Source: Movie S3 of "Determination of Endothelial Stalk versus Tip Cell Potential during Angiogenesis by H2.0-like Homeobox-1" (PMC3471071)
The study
The authors ask what the homeobox gene hlx1 does in endothelial cells during sprouting of the intersegmental vessels (ISVs) in zebrafish embryos. They use knockdown with morpholinos (MO), and transplantation to test single cells among unaltered neighbours.

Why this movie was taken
It is the control of the transplantation test. Cells from Tg(kdrl:GFP)s843 donors injected with control MO were placed in nontransgenic hosts. The grey-scale signal is taken to be GFP, which marks donor endothelial cells; host vessels are unlabelled and so not seen. Single panel, imaged from 20 hours postfertilization for about 16 h; about 60 frames, so roughly 16 min apart if evenly spaced. No clock or scale bar. The visible cells differ in position between the first and last frames; whether this is drift or a change of field is unsure.

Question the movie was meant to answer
Which positions (leading tip or trailing stalk) do control donor endothelial cells take up in sprouting ISVs over time?

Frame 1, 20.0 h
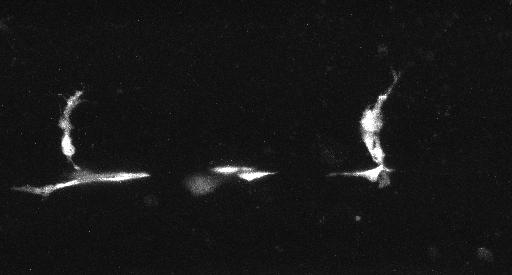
Endothelial cells are building intersegmental vessels by leaving the dorsal aorta and migrating dorsally between the somites. From other work, somite-derived Vegfa drives this sprouting. A tip cell leads with filopodia, stalk cells follow and keep the sprout joined to the aorta, and Dll4-Notch signalling between neighbours limits how many cells take the tip role. Here, kdrl:GFP marks only control-MO donor endothelium in an unlabelled host, so the movie tests which positions unperturbed donor cells take, the baseline for judging hlx1-knockdown cells.

Sprouting is already under way at 20 h. Two donor-containing sprouts rise from the axial vessel, probably the dorsal aorta. In one, the donor endothelium ends dorsally in fine filopodia and narrows to a thin link at its base. The other is bulkier, probably holds more than one cell, and sends a slender process ahead of its thick body. These leading ends suggest that donor cells hold the tip in both, although an unlabelled host cell further ahead cannot be excluded. Donor cells at both bases lie stretched along the axial vessel, as does a pair between the sprouts that shows no dorsal protrusion. The dim rounded object beside that pair could be an out-of-focus donor cell; its identity is unclear.

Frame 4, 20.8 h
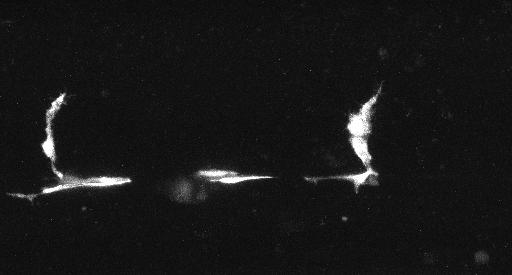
Donor endothelial cells are remodelling within the sprouts and lengthening along the axial vessel more than they are gaining dorsal height. The whole tissue shifts together, so positions are best judged against each sprout's base. In the slimmer sprout, the swelling that probably contains a nucleus moves dorsally away from the base and the thin basal link thickens, while fine tip filopodia come and go with little net advance. In the bulkier sprout, the forked leading process shortens slightly as its proximal part broadens, perhaps because cytoplasm is flowing into it. A clearer constriction between two bright bodies supports two donor cells in series, in leader and follower positions.

Along the axial vessel, the donor cell at that sprout's base and the nearest cell of the middle pair extend toward each other, roughly halving the gap. They are probably elongating along the vessel wall, perhaps over unlabelled host endothelium. The pair still sends nothing dorsally. The dim rounded signal changes shape and number between frames, which makes a single stationary donor cell less likely.

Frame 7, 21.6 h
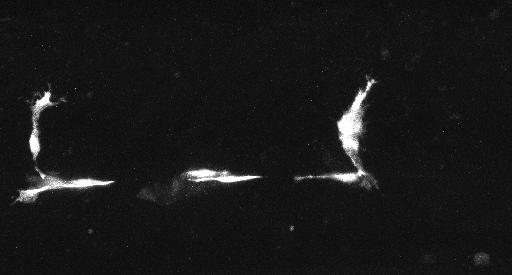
The donor cells leading both sprouts are still exploring dorsally, and only the bulkier sprout gains a little height. In the slimmer sprout, the tip spreads from a narrow end into a fan of filopodia on both sides, without net advance. Such branching is typical of a tip cell sampling guidance cues, probably including Vegfa. Its basal link stretches into a faint thread, so the earlier thickening was transient. Thinning cytoplasm or the start of separation from the basal donor cell could explain this, and an unlabelled host cell may bridge the gap.

In the bulkier sprout, the leading process first retracts, then extends beyond its earlier height, while short filopodia appear along its sides. The constriction blurs, perhaps because the two presumed cells overlap more.

Along the axial vessel, the slim sprout's basal cell shortens its long process and broadens that end. Beside the middle pair, the facing process extends and then withdraws, leaving the gap unclosed. The pair still does not sprout.

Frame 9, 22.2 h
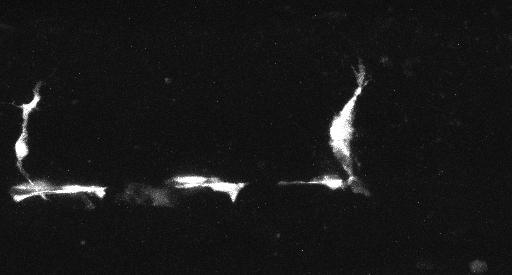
The tip endothelial cell of the bulkier sprout is now advancing dorsally: its leading process lengthens relative to the sprout's base and opens into a brush of filopodia. The constriction between the two bright bodies returns and then softens, so a donor leader with a donor follower remains likely. In the slimmer sprout, the tip resolves its fan into one dorsal process and one side branch, with a modest gain in height. This may be selection of a favoured direction. Its basal thread persists and can be traced across the basal donor cell, which weakens the idea that the sprout is separating.

Along the axial vessel, donor cells begin probing ventrally. One cell of the middle pair bulges, then forms a pointed ventral process, and the slim sprout's basal cell shows shorter ones. They may be spreading around the vessel wall. In other work, some endothelial cells leave the aorta ventrally toward the forming cardinal vein around this stage, but no cell does so here. The gap beside the pair stays open.

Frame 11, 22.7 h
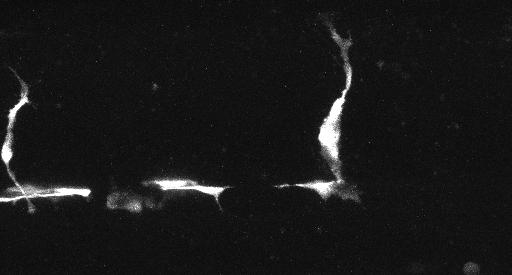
The bulkier sprout's tip endothelial cell has entered a fast dorsal advance, gaining about a third in height above its base. Its cell body hardly rises, so the gain comes from the leading process, which lengthens and stretches thin before ending in a fork with one dominant dorsal branch. This fits protrusion first, with the nucleus probably following later. The dimmer basal part still reaches the axial vessel; a separate donor follower remains plausible, but its boundary is not resolved.

In the slimmer sprout, the tip forks again, then loses its older side branch and redirects into one dorsal process, gaining less height. Its basal thread now crosses the axial donor cell and ends in a small ventral foot, so a ventral process I assigned to that basal cell probably belongs to the sprout, perhaps as a trailing anchor.

The middle pair's ventral process thins into a filament, and the gap beside the pair widens by about two-fifths, which argues against steady elongation toward contact.

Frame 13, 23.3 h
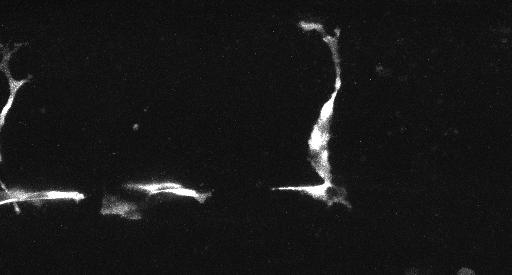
The two leading endothelial cells have swapped pace: the slimmer sprout's tip now advances while the bulkier sprout's tip stops gaining height. The slim tip climbs steadily, by about a quarter of its height, and splits into broad dorsal arms plus a side branch, so exploration and advance now go together. The bulkier sprout's dominant branch bends and extends along the body axis toward the slim sprout, leaving a short stub at the fork. It may have met a guidance boundary; it is too early to call this the start of the dorsal longitudinal vessel.

Below, the bulkier sprout's body resolves into several bright segments separated by dimmer regions, consistent with stretching or overlapping donor cells. A dark, GFP-ringed space opens in the dim foot just ventral to its base, possibly a vacuole, lumen or gap between processes.

The middle pair withdraws its ventral filament and facing process and shifts toward the slim sprout, widening the gap. The dim signal beside it briefly shows spiky edges, favouring motile donor endothelium.

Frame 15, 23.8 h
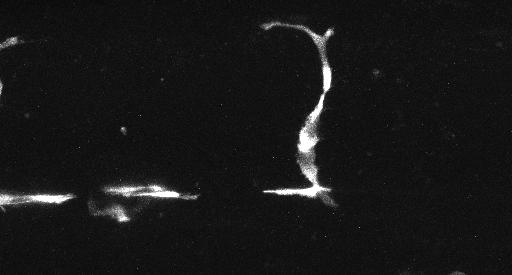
The tip endothelial cell of the bulkier sprout is turning from dorsal migration to growth along the body axis. Its bent branch nearly doubles in length toward the slim sprout, mostly early in the interval, while its height barely changes and the other fork arm stays a stub. The slim sprout, now partly out of view, loses its visible side branch and extends a dorsal arm with a fine filament toward the bulkier one at a similar level. This strengthens the idea of early dorsal longitudinal vessel assembly, though the tips remain far apart and have not connected.

Behind the bulkier tip, a bright swelling enlarges and moves dorsally as the segment below thins. It is probably the leader's nucleus or cytoplasm following its process; the constriction beneath it may mark the boundary with a donor follower.

The dark basal space disappears, so a stable lumen there is unlikely. The axial pair stays unsprouted, while the dim neighbour sharpens and reshapes its edges, further supporting a motile cell.

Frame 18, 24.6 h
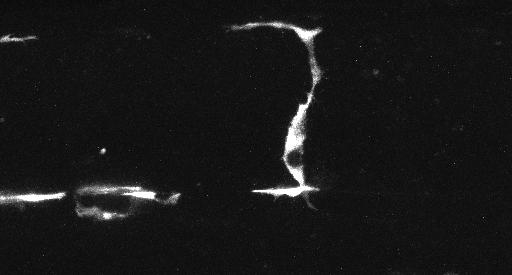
The tip endothelial cell of the bulkier sprout is moving its bulk up behind its process while it commits to growth along the body axis. The bright swelling below the turn climbs and stretches toward the dorsal junction until 24.3 h. At 24.6 h the stalk segment that held it has lost about half its signal, and the junction has become broad and bright instead. The cell body, probably with its nucleus, has most likely reached the bend, so it follows the route its process opened. The long branch extends by about a third at nearly constant height, narrowing the distance to the slim sprout's arm, still at a similar level. The opposite stub swings outward, making a T. These changes further support dorsal longitudinal vessel assembly, but no contact has formed.

Below the constriction, the presumed donor follower keeps its upper limit, and a round, GFP-poor space becomes sharp near its base late in the interval. Its return suggests a transient vacuole, early lumen pocket or gap around host tissue.

The axial pair stays unsprouted, but its end extends toward the slim sprout's basal cell. The dim neighbour spreads beneath it, so together they outline a dark oval, perhaps opposing walls of the axial vessel; whether this is lumen is unresolved.

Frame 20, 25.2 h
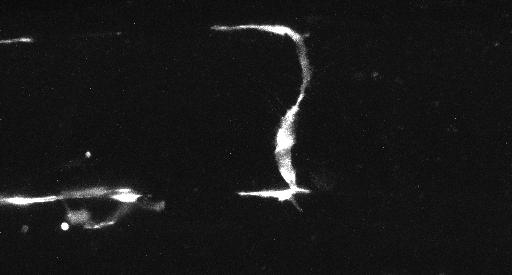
The tip endothelial cell of the bulkier sprout is carrying its cell body round the bend and consolidating its turn along the body axis. The bright contents that reached the junction now slide into the root of the long branch, leaving an even, dim stalk below; this is probably the nucleus and surrounding cytoplasm moving toward the new leading direction. Once tissue drift is allowed for, the long branch gains a little over a tenth, while the opposite stub shrinks to a spur and the T becomes a smooth bend. The slim sprout's arm advances modestly toward it. A faint filament lies between them at the same dorsal level, with a dim, vessel-shaped trace below it, so it is probably host endothelium of an intervening segment; no contact is visible.

Near the base, the GFP-poor space fills with intermediate signal beneath a sharp edge, so it was again transient. That edge may mark overlapping donor cells.

Along the axial vessel, the slim sprout's basal cell and the middle pair close their gap and appear continuous, probably touching or overlapping. The dim cell beneath sags ventrally, rounding at one end while staying linked by thin strands. This could be wall remodelling or early ventral departure toward the vein. New bright spheres nearby could be fragments or rounded cells.

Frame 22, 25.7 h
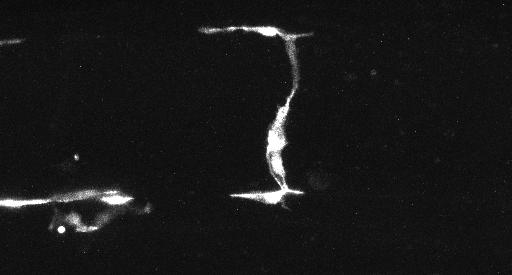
The tip endothelial cell of the bulkier sprout is exploring both directions along the body axis again: the short spur opposite its long branch regrows into a pointed process, restoring the T. My reading of a consolidated single turn was therefore premature. In other work, leading ISV cells join their neighbours along the dorsal line to build the dorsal longitudinal vessel [PMC8977097]. The long branch barely lengthens, and the bright body that rounded the bend becomes compact within its root while the stalk below stays dim and narrows, which supports a cell body, probably with its nucleus, now resting in the branch. The slim sprout's arm makes no clear net advance, the filament in the gap fades from view, and no contact is visible.

Lower in the bulkier sprout, a GFP-poor slit reopens late, separating a bright inner body from a thin marginal strand. Overlapping donor cells would explain this, but a vacuole or early lumen remains possible.

The axial contact persists. The ventral dim cell loses its rounded end and spreads into an irregular loop, favouring ongoing remodelling over departure.

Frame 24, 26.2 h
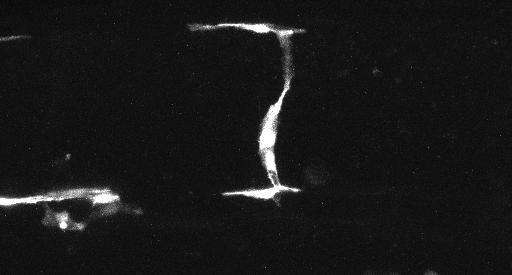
The two leading endothelial cells are closing the distance between them along the dorsal line, now mainly from the slim sprout's side. Its arm makes a clear late advance against the tissue drift, while the bulkier sprout's long branch gains only slightly and its opposite spur persists. The gap narrows by about a tenth, without contact. The leader's bright body stays compact and edges farther from the bend, so its displacement into the branch is lasting rather than a brief redistribution of cytoplasm.

Below the constriction, the bulkier sprout smooths into a slender column as its side projections and GFP-poor marginal slit disappear. A sharp dim boundary persists between its two bright bodies, favouring two donor cells in series. Near the base, paired thin strands flank a lasting GFP-poor space; this could be a wrapped host cell or an early lumen.

Ventral to the axial vessel, the dim loop opens into two patches, and a bright sphere comes to overlie one. It may be two cells, or one retracting its link.

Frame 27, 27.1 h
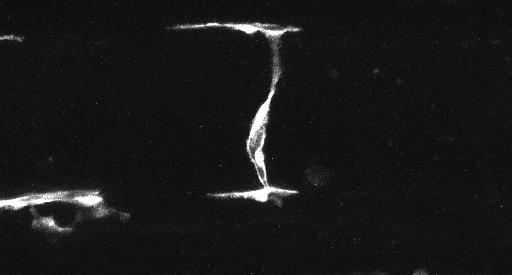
The bulkier sprout's tip endothelial cell keeps building along the dorsal line in both directions. Its long branch gains about a tenth in length and tapers, its opposite spur extends slightly, and the bright swelling moves a little farther from the bend. The slim sprout's arm also advances against the local tissue drift and thickens at its end. The gap narrows again by just under a tenth, without contact.

Lower in this sprout, GFP-poor space expands along the column. It opens first beside the lower bright body, then reaches dorsally into the upper one, while thin bright margins persist down to the base. The upper cell's bright contents shift dorsally late. My picture of two donor cells stacked end to end now looks too simple: they probably overlap side by side, perhaps around an early lumen or an unlabelled host cell.

Its basal axial cell elongates slightly both ways. Ventral to the axial pair, the bright sphere disappears and the patches largely rejoin around the dark oval, arguing against lasting separation.

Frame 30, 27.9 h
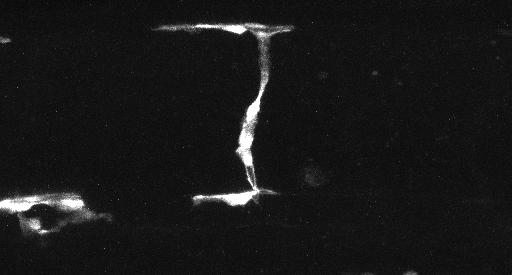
The basal donor endothelial cell is polarising along the axial vessel, toward the middle pair. Its bulk shifts away from the sprout's foot, its process on that side becomes thick and blunt, and the opposite process shortens and dims. This looks like redistribution of cell contents toward a leading side, perhaps the start of migration, although the pair drifts too and the gap does not close.

In the sprout above, the long GFP-poor space disappears early. The column then resolves into bright segments with a dimmer zone between them, while a GFP-poor pocket with two thin margins persists just above the base. The expansion I described last time was therefore transient, and only the basal pocket lasts. Shifting overlap between donor cells explains this better than a lumen opening steadily, though an early lumen at the base remains possible.

Dorsally, growth slows: the long branch and spur lengthen only slightly, the swelling stays near the bend, and the gap to the slim sprout's arm barely changes. The ventral loop still surrounds its dark oval.

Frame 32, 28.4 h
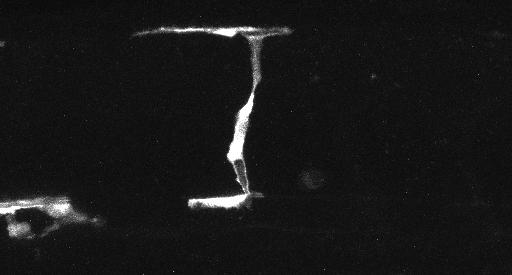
The lower donor endothelium of the bulkier sprout is hollowing or being drawn thin near its base. The persistent basal pocket lengthens and widens, mostly late in the interval, while the bright body above it pulls up to a blunt, sharply edged end. The pocket holds faint signal between two brighter thin margins, as a thin cytoplasmic sheet around a tube would, so an early lumen gains some support over simple overlap. A sheet wrapped around an unlabelled host cell would look the same, and no flow or lumen marker is available.

Above it, the bright segments merge, but the narrow boundary with the dimmer leader persists. Dorsally, that leader resumes growth: its long branch gains about a tenth steadily, the spur slightly, and this accounts for nearly all of a similar narrowing of the gap, still without contact.

The basal axial cell spreads its contents into an evenly thick bar and further shortens its opposite process. It does not advance relative to the sprout's foot, however, so the migration I suggested is not supported yet.

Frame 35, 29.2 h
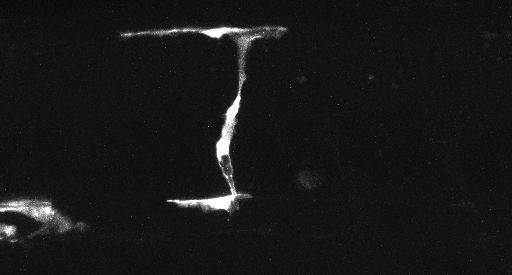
The basal donor endothelial cell re-extends toward the middle pair. Its blunt end thins to a point over the interval, reaching about a tenth farther from the sprout's foot, while the bulk of its contents gathers back near that foot. A slender process now precedes the cell body, so the blunt end I called a leading side at 27.9 h was probably just a transient shape. Whether this is exploration or spreading along the axial vessel wall is unclear.

In the sprout above, the basal pocket first widens beneath the bright body, then narrows as its thin margins draw together partway down, leaving an upper compartment and a narrow slit toward the base. A GFP-poor space lasts but is being reshaped, as in an unstable early lumen or a sheet around a host cell. The bright body dims in its middle, suggesting redistributed contents or shifting overlap.

Dorsally, the leader's spur extends and broadens while its long branch gains almost nothing. The slim sprout's arm has left view, so contact can no longer be judged.

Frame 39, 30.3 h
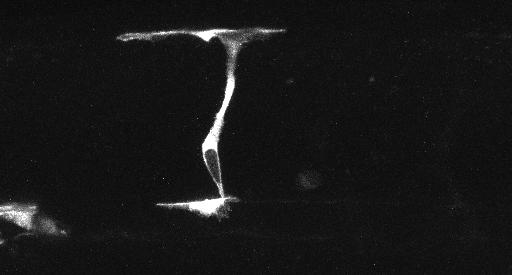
The lower donor endothelium of the bulkier sprout is behaving like a young vessel segment whose lumen collapses and reinflates. The basal pocket first shrinks and pinches into small compartments, reaching its minimum near 29.8 h. It then reopens abruptly, within about a frame, into one smooth wedge running from the blunt end of the bright body almost to the axial vessel, and widens further. Such fast opening between thin margins strengthens the lumen reading; fluid entering from the aorta or fusing vacuoles could drive it. The bright body's lower end also retreats dorsally as the wedge lengthens, so stretching of a trailing end may contribute. Without flow or a lumen marker, a sheet around a host cell remains possible.

Above it, the presumed follower pushes its bright contents dorsally by about a quarter of their height above the foot, mostly in one step near 29.8 h, filling the narrow neck under the dimmer leader. Its cell body may be starting up the stalk, as the leader's did earlier; greater overlap with the leader would look similar.

Dorsally, the leader's spur lengthens and thins to a point, while the long branch broadens at its tip without net gain. The basal axial cell keeps its reach, and its gap to the drifting pair widens slightly.

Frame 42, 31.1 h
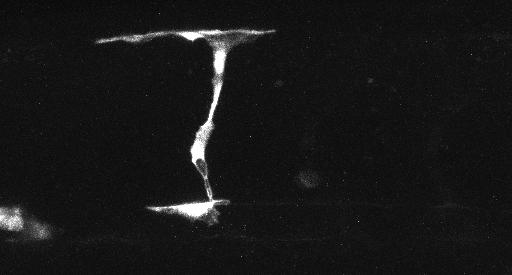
The lower donor endothelium of the bulkier sprout is losing its opened space again while its contents redistribute in both directions. The basal pocket loses well over half its area within the first frame and pinches below. It then stays a short compartment over a narrow slit as the bright body above settles closer to the axial vessel. The wide wedge at 30.3 h was therefore short-lived; an unstable early lumen still fits, as does a reshaped sheet around a host cell.

Higher up, the column thins between two swellings. The upper one edges dorsally, then late and abruptly fills the neck under the leader's T, with a dim band now beneath it. It is probably a cell body or nucleus moving dorsally, although a changed overlap is possible; division is not excluded, but no rounding or separating daughters are resolved.

Dorsally, the leader's long branch gains slightly under a tenth and tapers, while the spur barely changes. The basal axial cell keeps its reach. The middle pair loses its thin dorsal edge and looks more rounded, though focus may contribute.

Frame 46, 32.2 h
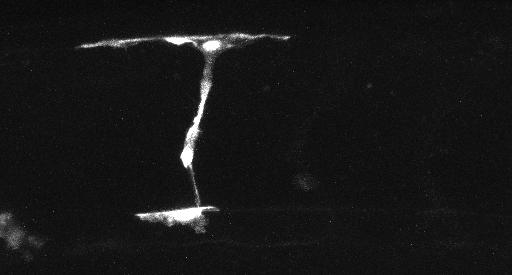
The upper donor endothelial cell probably moves its nucleus-rich body into the dorsal junction. Within about a frame, the bright swelling rises by roughly a tenth of the vessel's height, becomes compact and leaves a dim neck. It then stays at the junction and flattens along the body axis. This favours translocation over the changed overlap I considered at 31.1 h. With the swelling still in the long branch, two bright bodies now lie dorsally and a third in the lower column, suggesting perhaps three donor cells; no division is seen here.

Dorsally, the spur extends steadily by about two-fifths and the long branch by under a tenth, while the vessel's height is unchanged. Growth is thus now mainly along the dorsal line, on the previously shorter side.

The basal pocket narrows progressively until a single thin thread reaches the axial vessel. If it was a lumen, it has collapsed; stretching of a sheet-like trailing end also fits. The basal axial cell keeps its reach.

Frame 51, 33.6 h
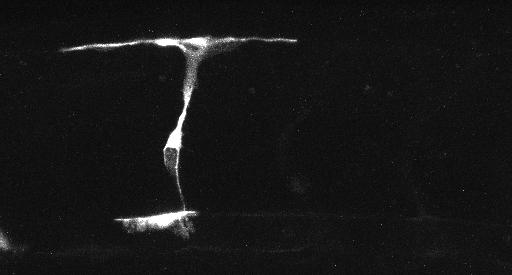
The lower donor endothelial cell opens a closed compartment again, at a new level. A GFP-poor pocket with thin bright margins appears within about a frame where the bright lower end had been, nearly closes at 32.7-33.0 h, then reopens and enlarges to 33.6 h as the bright contents retreat dorsally. It tapers into the single thread, which shows no visible opening to the axial vessel throughout, so filling straight from the aorta, which I suggested at 30.3 h, looks less likely. A large vacuole or sealed lumen pocket fits better, although a sheet cupping an unlabelled host cell remains possible.

Dorsally, the compact body at the junction flattens into the dorsal line, leaving a funnel-shaped neck and a small GFP-poor gap between strands. Once drift is allowed for, the spur lengthens steadily by about a quarter while the long branch barely grows, so dorsal extension remains one-sided. The basal axial cell gains about a tenth in reach, resuming slow spreading along the vessel.

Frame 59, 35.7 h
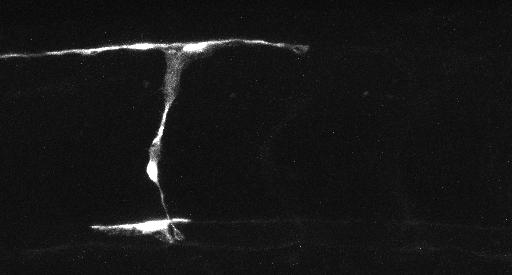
The lower donor endothelial cell slides its bright, probably nucleus-rich contents back toward the axial vessel. The pocket beneath them narrows, then is gone by 34.1 h as the contents fill its place, mostly in a single frame step, cutting the height of their lower end above the foot by about a third. A dimmer zone with thin margins then sharpens above them, so the cell may be displacing a vacuole or lumen pocket or shifting within a thin sleeve. This reversal makes stable lumen opening from the 33.6 h pocket unlikely. The basal thread persists.

Dorsally, the leading endothelium extends both ways: drift allowed for, the long branch gains at least a third and the spur about a quarter, so the one-sided growth I described has ended. The spur's tip frays as if still exploring. The two bright dorsal bodies move apart across the junction, supporting separate donor cells, one per branch. The basal axial cell thins its ventral fringe and flattens, gaining about a tenth in reach along the vessel. Control donor endothelium thus holds leading, trailing and basal positions.

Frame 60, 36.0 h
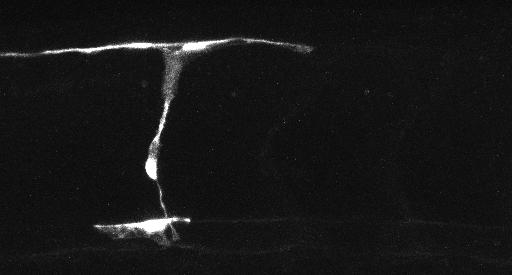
The basal donor endothelial cell is spreading a thin sheet ventrally again along the axial vessel. A dim, ragged veil deepens along much of its underside within this single frame step, while its bright body and overall length barely change. The ventral fringe withdrawal I described at 35.7 h was therefore short-lived, and the cell is probably still probing or covering the vessel wall. The sprout's small ventral foot narrows, but its basal thread still reaches the axial vessel.

Higher up, the lower donor cell's bright body rounds off at its ventral end without clearly moving, and the dimmer zone above it persists, so the reversal toward the aorta has paused. Dorsally, the spur lengthens by only a few percent as its frayed tip becomes more compact. The long branch runs out of view, so its growth and any contact cannot be judged.

Control donor endothelium ends the movie in the dorsal line, the trailing column and the axial vessel, so in this sprout it was not confined to either tip or stalk.

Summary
Intersegmental vessels form when endothelial cells leave the dorsal aorta in file. From other work, Vegfa draws the tip cell dorsally, and Dll4-Notch signalling limits how many neighbours lead. At 20.0 h, control donor cells already occupied two sprouts and flat positions along the axial vessel. The bulkier sprout's leader protruded first, raising the sprout's height by about two-thirds by 23.3 h, then turned along the body axis. Its bright cell body followed, climbing the stalk from 23.5 h and rounding the bend into the long branch by 25.2 h. By 26.2 h the sprout formed a T, probably the start of the dorsal longitudinal vessel. The slim sprout sent an arm toward it, but no donor contact was seen before the arm left view; a faint vessel, probably host, lay between them.

Below the T, donor cells shifted and overlapped, and GFP-poor pockets opened and closed, most clearly at 30.3 h. From 29.8 to 31.4 h a second bright body, probably containing a nucleus, climbed into the dorsal junction, then moved into the opposite branch. By 36.0 h the dorsal branches were long, one bright body remained in the column on a thin basal thread, and the basal cell stayed on the axial vessel.

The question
Control donor endothelial cells take both positions: they lead the sprouts and also trail within them, and some stay at the base on the axial vessel. Leading cells with filopodia or turning branches are clearest at 20.0 and 23.3 h. The T with bright bodies in the column below it at 26.2 and 30.3 h shows leading and trailing donor endothelium together, and 36.0 h shows all three levels occupied.

The movie answers partly. Host cells, at best faintly visible, could lie ahead of or between donor cells, cell boundaries are unresolved, and one sprout leaves view. One embryo cannot give the frequency of each position or show how hlx1 knockdown changes it.

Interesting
1. Pockets in the lower column open within about a frame and collapse repeatedly (24.6-33.8 h), late on even when only a thread reaches the axial vessel. They could be vacuoles or a sealed, unstable lumen; a sheet around a host cell remains possible. Confidence is moderate that they are real, low on identity. Test with membrane and junction markers, labelled host endothelium and microangiography.

2. Two bright bodies climb the same stalk in turn (23.5-25.2 h and 29.8-31.4 h), ending in opposite dorsal branches. A follower may become a second leader, so position may not be fixed. Confidence is high that the bodies move, moderate that they are separate cells. Test with nuclear and membrane reporters at shorter intervals, which would also reveal division.

3. The axial pair sends out no dorsal sprout while in view, although a dim neighbour remodels ventrally. Notch signalling or arterial-venous fate could restrain it, or host cells may already supply the sprout there. Confidence is high for the absence of a sprout, low for the cause. Test with Notch reporters or inhibition, arterial and venous markers and labelled host endothelium.

